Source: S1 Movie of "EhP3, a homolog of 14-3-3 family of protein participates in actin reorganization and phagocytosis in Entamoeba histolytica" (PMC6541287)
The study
The authors examine EhP3, one of three 14-3-3 isoforms of this motile, phagocytic parasite that causes human amoebiasis. They use live and fixed imaging, conditional knockdown and overexpression, and binding assays to test whether it has a role in the actin cytoskeleton, motility and phagocytosis.

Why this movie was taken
It is part of the basic description of EhP3 in motile cells. Live E. histolytica trophozoites (strain HM1:IMSS) carry a plasmid expressing full-length EhP3 with GFP at its N-terminus; green shows where this fusion protein is. There is no separate marker for actin, membrane or cytoplasm. Single panel, green fluorescence only, confocal, stage at 35°C. The printed clock runs from 0 to 1.580 s over 25 frames, about 66 ms per frame if evenly spaced; the methods instead state a 10 ms interval, so the true timing is uncertain. Scale bar 10 µm.

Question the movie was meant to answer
How is GFP-EhP3 distributed in a moving trophozoite, and does its distribution change, if at all, when pseudopods form?

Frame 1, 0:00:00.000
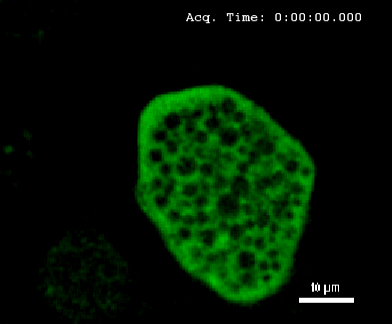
The trophozoite of *E. histolytica* crawls and eats with one actomyosin cortex. In work on this amoeba on glass, actomyosin contracts at the rear and a pressure gradient helps to fill growing blebs and pseudopods (PMC11302856). In blebbing cells generally, the membrane comes away from the cortex or the cortex gives way, fluid cytoplasm rushes in, and actin is rebuilt beneath the new membrane. 14-3-3 proteins are dimeric adaptors that bind mostly phosphorylated partners, in other cells including actin regulators. The experiment asks whether GFP-EhP3 simply fills the cytosol or concentrates where the cortex is remodelled.

At this moment the cell, about 30 by 40 µm, has no large pseudopod. GFP-EhP3 pervades the cytosol and is excluded from dozens of round compartments, mostly 1–3 µm across, probably the endocytic and phagocytic vacuoles that crowd this endoplasm. It is brighter in the vacuole-free rim, the ectoplasm, which is thickest along one end and part of the adjoining flank. That could mean cortical binding, but organelle-free cytosol would also look brighter: a small clear patch well inside the endoplasm nearly matches the rim. There is no volume marker to separate the two. On that flank a small, dimmer swelling bulges past the rim, possibly an incipient bleb. The faint round neighbour probably expresses little fusion protein or lies out of focus.

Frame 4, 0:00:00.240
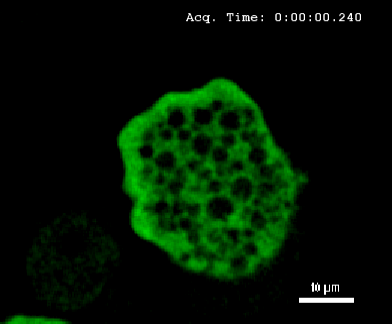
The trophozoite has polarised: it pushes out broad lobes on the side with the thick ectoplasm and draws in the opposite side. The leading shoulder has advanced about 3–4 µm. Late in the interval a second lobe rounds out farther along the same flank, separated from the first by a notch. The end away from the leading side has retreated about 5 µm, and the trailing flank has shrunk to leave a small tag, perhaps a point of adhesion. Contraction there probably drives cytosol forward, though no actomyosin is labelled. The faint neighbour shifts about 4 µm in the same direction as that retreating end, so part of the retreat may be drift. Most of the change falls within a 210 ms clock jump, and movement this large in that time is implausibly fast, so the clock probably under-reads.

GFP-EhP3 is bright throughout the vacuole-free lobes and weaker along the trailing flank. That fits recruitment to the forming pseudopod, but also clear cytosol pouring in while vacuoles lag behind. The small swelling that looked like a possible bleb did not persist; the second lobe arose farther along the flank.

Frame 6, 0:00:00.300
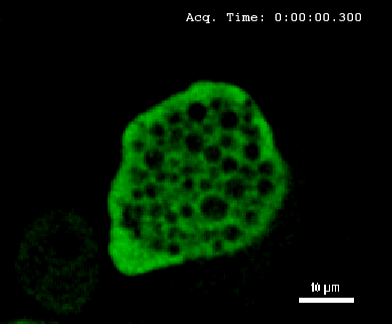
The trophozoite now throws out its largest pseudopod so far. A round, bleb-like bulge about 8 µm wide burst out just beyond the second lobe, with a sharp notch at its neck, then its base broadened until it merged into a blunt, tapering front. Such an abrupt, spherical onset fits cytosol being driven through a local weakness in the cortex, with actin probably reinforcing the new surface later.

GFP-EhP3 filled the bleb evenly from its first appearance, with no brighter rim, and to about the same level as the lobe already beside it, while vacuoles stopped at its base. The second lobe's bright ectoplasm thinned at the same time, and a large vacuole came to lie against its edge, suggesting that clear cytosol drained into the bleb. This favours bulk filling over binding confined to the new cortex, though recruitment throughout the pseudopod remains possible without a volume marker.

The trailing tag has gone, probably released or retracted. The faint neighbour shifted the same way by about 2 µm, so some apparent advance may be drift.

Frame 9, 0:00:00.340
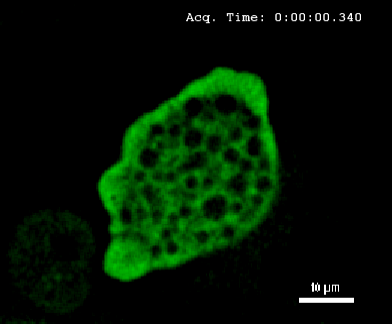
The trophozoite now blebs at several sites. At the end far from the earlier pseudopod, a rounded bulge erupts about 3 µm outward; late in the interval a second opens beside it, and the two form a broad clear cap. The flank lobe also re-expands between notches. The opposite flank retreats about 2 µm, so contraction there is probably pressurising cytosol that escapes wherever the cortex yields.

GFP-EhP3 fills each bulge as soon as it appears, without a brighter membrane edge, while vacuoles stay below. This again favours entry with vacuole-free cytosol, but rapid recruitment remains possible.

The earlier pseudopod barely extends. It rounds up, and a thin, dimmer band comes to separate it from the endoplasm. That band could be old cortex or membrane left across the bleb's neck, but a vacuole lay at this spot just before, so a flattened or out-of-focus vacuole is as likely. If the band is residual actin, GFP-EhP3 is not enriched on it. Without an actin marker, this remains a guess.

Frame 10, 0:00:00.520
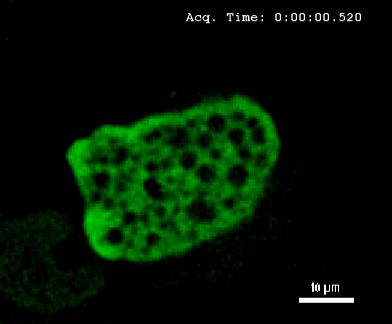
The trophozoite has shifted its advance from the far end to the lobed flank, within a 180 ms clock jump that hides the steps. The clear cap withdraws about 5 µm and its ectoplasm thins to a narrow rim with vacuoles close beneath, while the flank lobe pushes out about 6 µm into an angular front. The opposite flank barely moves, so the cell lengthens across its former long axis. Contraction at the old cap probably pushes cytosol toward the new front. The faint neighbour spreads a little the opposite way, toward this cell, so drift explains little of the advance.

The older pseudopod is being absorbed into the cell body. The dim band across its neck has gone and a 2–3 µm vacuole sits inside it, as expected if residual cortex there had broken down and let endoplasm through.

GFP-EhP3 loses its uniform brightness there as vacuoles enter, staying high mainly in clear cytosol along the outer edge and at the new front. This again favours organelle exclusion, although release from the maturing cortex could look similar.

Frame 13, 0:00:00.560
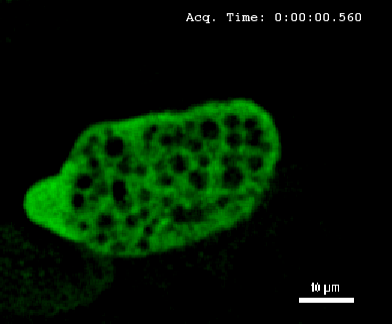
The trophozoite abandons the angular lobe and throws out a large bleb from the concave stretch of cortex between that lobe and the older pseudopod, so the angular front was short-lived. The surface advances about 11 µm, fastest at onset and then slowing, as expected if pressurised cytosol bursts through weak cortex and the pressure then eases or actin rebuilds. Taken literally, the clock would give nearly 300 µm/s, so it again looks too fast.

The endoplasm follows: an elongated vacuole moves about 6 µm toward the bleb, mostly after the first burst, and others crowd at its base. The angular lobe smooths into the flank, while the opposite end hardly moves. Fluid therefore probably comes from nearby lobes and internal flow, more than from whole-cell translocation.

GFP-EhP3 is bright and even throughout the bleb from its first appearance, with no membrane rim. It is also about 15–20% brighter there than in the clear ectoplasm along the adjoining flank, even at the same distance from the membrane. Entry of vacuole-free cytosol explains the even filling; the extra brightness could come from a thicker lobe filling the optical section, or from recruitment throughout the pseudopod.

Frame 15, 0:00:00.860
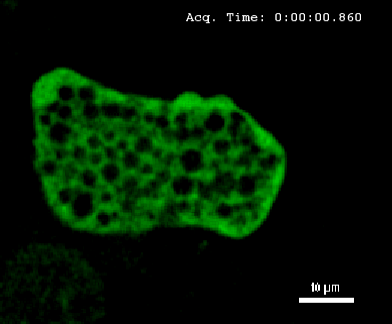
The trophozoite first widens its bleb sideways: clear cytosol spreads up the adjoining flank about 5 µm in one 10 ms clock step, as if cortex at the notch were peeling or yielding. That is again implausibly fast. The clock then jumps by 290 ms, so the next steps are unseen. By its end, the cell has replaced that front with a blunt lobe at the neighbouring corner, formed a waist and raised two small bulges along the flank. The earlier bleb's surface has withdrawn about 4 µm, consistent with contraction driving fluid elsewhere.

Endoplasm now packs the former bleb area nearly to its edge, and GFP-EhP3 there has dropped to the level between vacuoles. It stays bright in the new lobe's clear cap and the small bulges, but also along a strip of opposite-end surface that receded about 4 µm. Brightness therefore follows vacuole-free cytosol rather than protrusion alone, although cortical binding could contribute. A focus shift may explain some of the new vacuole pattern.

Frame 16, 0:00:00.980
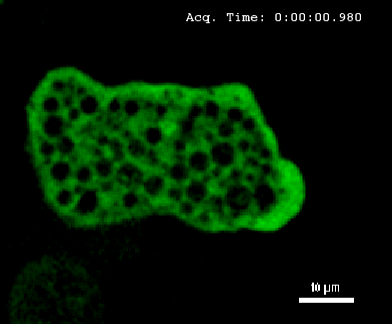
The trophozoite switches front again, during a 120 ms clock jump: the far end, part of which had already edged outward, now bulges about 5 µm as a rounded, clear cap, probably a bleb. A sharp notch marks one margin, as expected if a limited stretch of cortex yielded, while the other margin blends smoothly into the flank. Cortex just beyond the notch, under the earlier bright strip, pulled in about 1 µm. The concave waist on the opposite flank drew in about 2 µm, so contraction there could have supplied pressure. The two small flank bulges have given way to a broader angular lobe.

The corner lobe that was the front has stalled, and endoplasm has filled it, leaving GFP-EhP3 bright only in a thin rim. In the new cap GFP-EhP3 is even, with no membrane edge, and large vacuoles stop at its base. A compact patch about 2.5 µm across also brightens deep in the endoplasm; it is too far inside for cortical binding, and could be a pocket of clear cytosol or a discrete body. The cap looks about 10% brighter than other clear ectoplasm; local recruitment or greater depth in focus could cause that.

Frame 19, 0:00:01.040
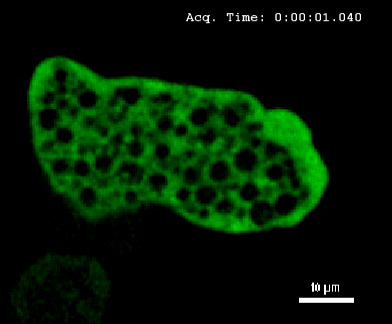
The trophozoite now keeps its front at one end and advances it by adjacent blebs. The cap first widens when a second bulge opens beside it, then pushes out again, advancing this end about 4 µm overall. Finally, a clear bleb about 11 µm wide at its base fills the concave stretch between the cap and the angular lobe, with a sharp notch on the lobe side and a shallower one at the cap. Cortex weakened by one bleb may favour yielding next to it; alternatively, concave membrane itself may favour detachment, as in blebbing *Dictyostelium* (PMC5532237).

Endoplasm follows: several vacuoles in the leading half move forward, by up to about 4 µm, while those at the opposite end shift only about 1 µm. There, one corner draws in and the other lobe extends about 2 µm, so the cell stretches rather than translating as a whole.

GFP-EhP3 fills each bulge without a membrane edge. Where vacuoles approach the older cap, its broad bright zone narrows to a rim. Cytosol redistribution still explains this, though the rim could include cortical binding. The bright patch deep in the endoplasm sharpens into a streak about 3 µm long, brighter than any ectoplasm, and then vanishes. That suggests a discrete body passing out of focus, rather than a pocket of clear cytosol.

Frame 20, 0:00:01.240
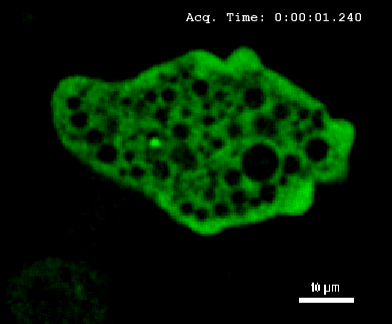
The trophozoite now moves as a whole: its front advances about 5 µm and its rear follows by about 4 µm, where before it mainly stretched. The faint neighbour stays nearly in place, so drift explains little of this. The rear has narrowed to roughly half its width, probably because actomyosin squeezes cytosol forward. The clock jumps 200 ms, so the order of steps is unseen.

Blebbing persists around the leading half. Two lobes separated by a sharp notch form the front, and two bulges rise on the flank, the smaller one dome-shaped. A vacuole about 4 µm wide has entered the foremost lobe. Another, about 6–7 µm wide, appears behind it; fusion or a focus shift could account for it.

GFP-EhP3 remains even in clear lobes, without a membrane edge, and weaker where vacuoles enter. The lobes are not equal, however: the second front lobe is about 10–15% brighter than the foremost lobe and the flank bulges, from greater thickness or local recruitment. A small, very bright spot lies next to a vacuole deep in the endoplasm, possibly an aggregate or vacuole-associated material. It may or may not be the streak that vanished earlier, and it is unrelated to any pseudopod.

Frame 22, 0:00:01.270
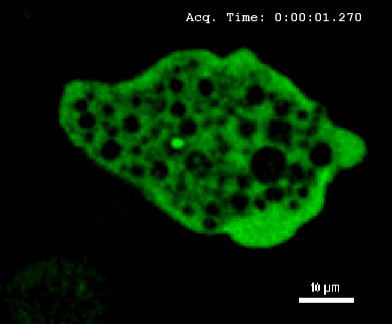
The trophozoite opens another bleb beside the existing ones. The foremost lobe first pushes out about 2.5 µm and then stalls as a narrow, rounded tip. A broad bulge then advances about 5 µm from the flank behind the second lobe and merges with it. At the bulge's rear notch, the old angular corner loses most of its clear ectoplasm and a vacuole comes close to the membrane, suggesting that its cytosol drained into the bulge.

The tail retracts about 1.5 µm, so contraction there may help supply pressure. The bright spot moves about 4 µm forward with the central endoplasm, while some vacuoles near the flank barely move. It is therefore probably a carried particle, not a fixed cortical site.

GFP-EhP3 again fills the new bulge evenly, without a membrane edge. However, it is brighter there than in the equally vacuole-free front tip, so vacuole exclusion alone does not explain its level; greater cell depth in the optical section or local recruitment could.

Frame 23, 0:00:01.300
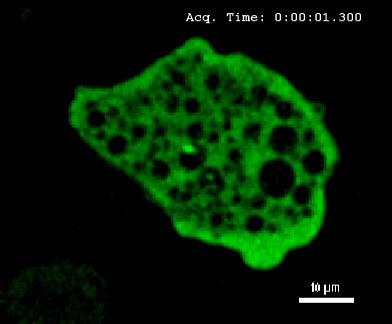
The trophozoite turns its advance from the old front to the flank bulge: the narrow front tip withdraws about 5 µm, while a secondary bleb, about 7 µm wide and notched on both sides, bursts about 4 µm from the bulge's surface. The tail retracts another 2 µm. Contraction there and fluid from the collapsing tip could both feed the new bleb, which probably opened through cortex still weak after the previous one. A smaller bleb rises about 2 µm on the opposite flank, so the cell still yields at several sites.

The largest vacuole moves about 3 µm toward the growing side, as endoplasm follows. The bright spot, carried along about 2 µm, now abuts a vacuole, supporting vacuole-associated material.

GFP-EhP3 fills the new bleb evenly, at about the level of the clear ectoplasm behind it, with no membrane edge. The opposite bleb looks dimmer although equally new, so recruitment to every forming pseudopod is less likely than bulk filling combined with differences in cell depth.

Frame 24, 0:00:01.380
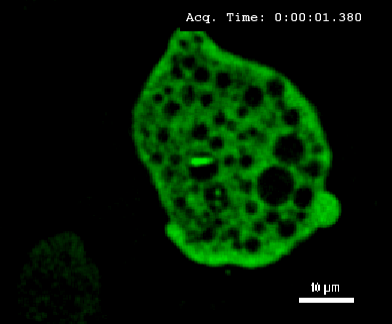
The trophozoite pulls in its tail and rounds up. The tail retracts about 12 µm while the largest vacuole moves only about 1 µm, so the rear collapses toward a nearly stationary leading half. Actomyosin contraction there probably repressurises the cytosol. A sharply notched, dome-shaped bleb about 6 µm wide has erupted near the former front, while the previous bleb has merged into a broad, smooth margin with a smaller bright bulge at its far corner. The opposite bleb has become a longer lobe, its end hidden by the clock label, with small vacuoles already inside. The order of events is unseen because the clock jumps 80 ms.

GFP-EhP3 fills the new bleb evenly, without a membrane edge, at the level of the smooth margin that has stopped advancing. It is weaker in the vacuole-containing lobe, again as expected from clear cytosol entering first.

The bright spot is now a straight bar about 4 µm long that has moved with its vacuole and lies along or just inside the vacuole's edge. It is probably ingested or aggregated material, possibly autofluorescent; a turn or focus shift could explain its apparent lengthening.

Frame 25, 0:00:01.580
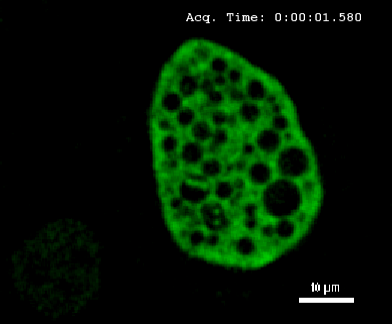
The trophozoite pauses between protrusions: the dome-shaped bleb and the opposite lobe are gone, leaving a smooth ovoid without a notch or clear cap. The cortex has probably retracted or absorbed both, with actin likely rebuilt beneath the membrane, but the 200 ms clock jump hides the steps. Both flanks have drawn in about 3–4 µm and the small corner bulge is gone. Length changes little and the cell's outline loses about 14% of its area, so volume may have moved out of the optical section. The largest vacuoles, and the one carrying the bar, shift about 2–4 µm away from the collapsed lobe, toward the end that had the smooth margin. That fits backflow as the lobe empties.

With no pseudopod, GFP-EhP3 forms a fairly even, narrow rim, only slightly brighter than the cytosol between vacuoles. Its bright zones have thus come and gone with clear cytosol, favouring bulk filling, although reversible recruitment remains possible without a volume marker.

The bar has dimmed to a thin line along its vacuole, so rotation or refocusing probably explains its earlier brightness.

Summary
The trophozoite probably moves by squeezing its cytosol with a contractile actomyosin cortex, so that fluid bursts out wherever the cortex yields. Only GFP-EhP3 is labelled, so contraction and actin repair are inferred. The cell starts without a large pseudopod (0), polarises by 0.240 s and throws out a spherical bleb by 0.300 s. Several sites yield by 0.340 s, and a burst of about 11 µm follows by 0.560 s. The front then switches to the opposite end (0.980 s), where neighbouring blebs advance it until about 1.270 s. The tail collapses by 1.380 s, and the cell is a smooth ovoid by 1.580 s, about 6 µm from where it began. In each cycle clear cytosol enters first, vacuole-laden endoplasm follows, and the lobe is absorbed or withdrawn. The clock jumps by 10–290 ms and implies implausible speeds, whereas stimulated trophozoites migrate at close to 1 µm/s (PMC6117912). In the study's erythrophagocytosis movie the same kind of clock has an erythrocyte enclosed in under 0.2 s. The order of visible states is therefore more reliable than the rates.

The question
The movie answers this partly. GFP-EhP3 pervades the cytosol, is largely excluded from vacuoles and is brightest in vacuole-free ectoplasm. It fills new pseudopods evenly from their first visible frame (0.300, 0.340, 0.560, 0.980 s), without a brighter membrane edge. Its bright zones shrink as vacuoles enter (0.520, 0.860 s), leaving a narrow rim at 1.580 s. The distribution therefore changes with pseudopods, and bulk flow of clear cytosol can explain the even filling and the later fading. It does not by itself explain why several protrusions are about 10–20% brighter than other clear ectoplasm (0.560, 0.980, 1.240, 1.270 s); these could be thicker in the optical section or could recruit EhP3. Stalled or receding clear zones can also be bright (0.860, 1.380 s). Without a volume or actin marker, the movie cannot decide between these.

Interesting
Blebs repeatedly open beside earlier ones (0.340, 1.040, 1.300 s), and two of the clearest fill concave stretches between lobes (0.560, 1.040 s). Recently ruptured cortex may stay weak, or concave membrane may detach more easily, as in *Dictyostelium* (PMC5532237). I am moderately confident of the pattern and unsure of the cause. Imaging labelled actin and membrane in 3D, with reliable timing, and comparing bleb sites with curvature and with random placement would test it.

Equally clear lobes differ in GFP-EhP3 brightness: the flank bulge exceeds the front tip at 1.270 s. Some pseudopods may recruit EhP3, or may simply be thicker; I slightly favour thickness. Co-expressing a free red fluorescent protein and measuring the ratio, plus a phosphopeptide-binding mutant, would separate these.

Some compartments have contents: a bar along or within a vacuole (a spot from 1.240 s, a bar at 1.380 and 1.580 s) and a mottled body about 5 µm wide with small bright dots inside (about 1.270 to 1.580 s). The bar could be ingested or aggregated material. The mottled body keeps more signal than the empty vacuoles, so it could be a nucleus or a vacuole with internal vesicles. I am unsure of either. A DNA dye, a fluid-phase tracer and untransfected controls for autofluorescence would help identify them.

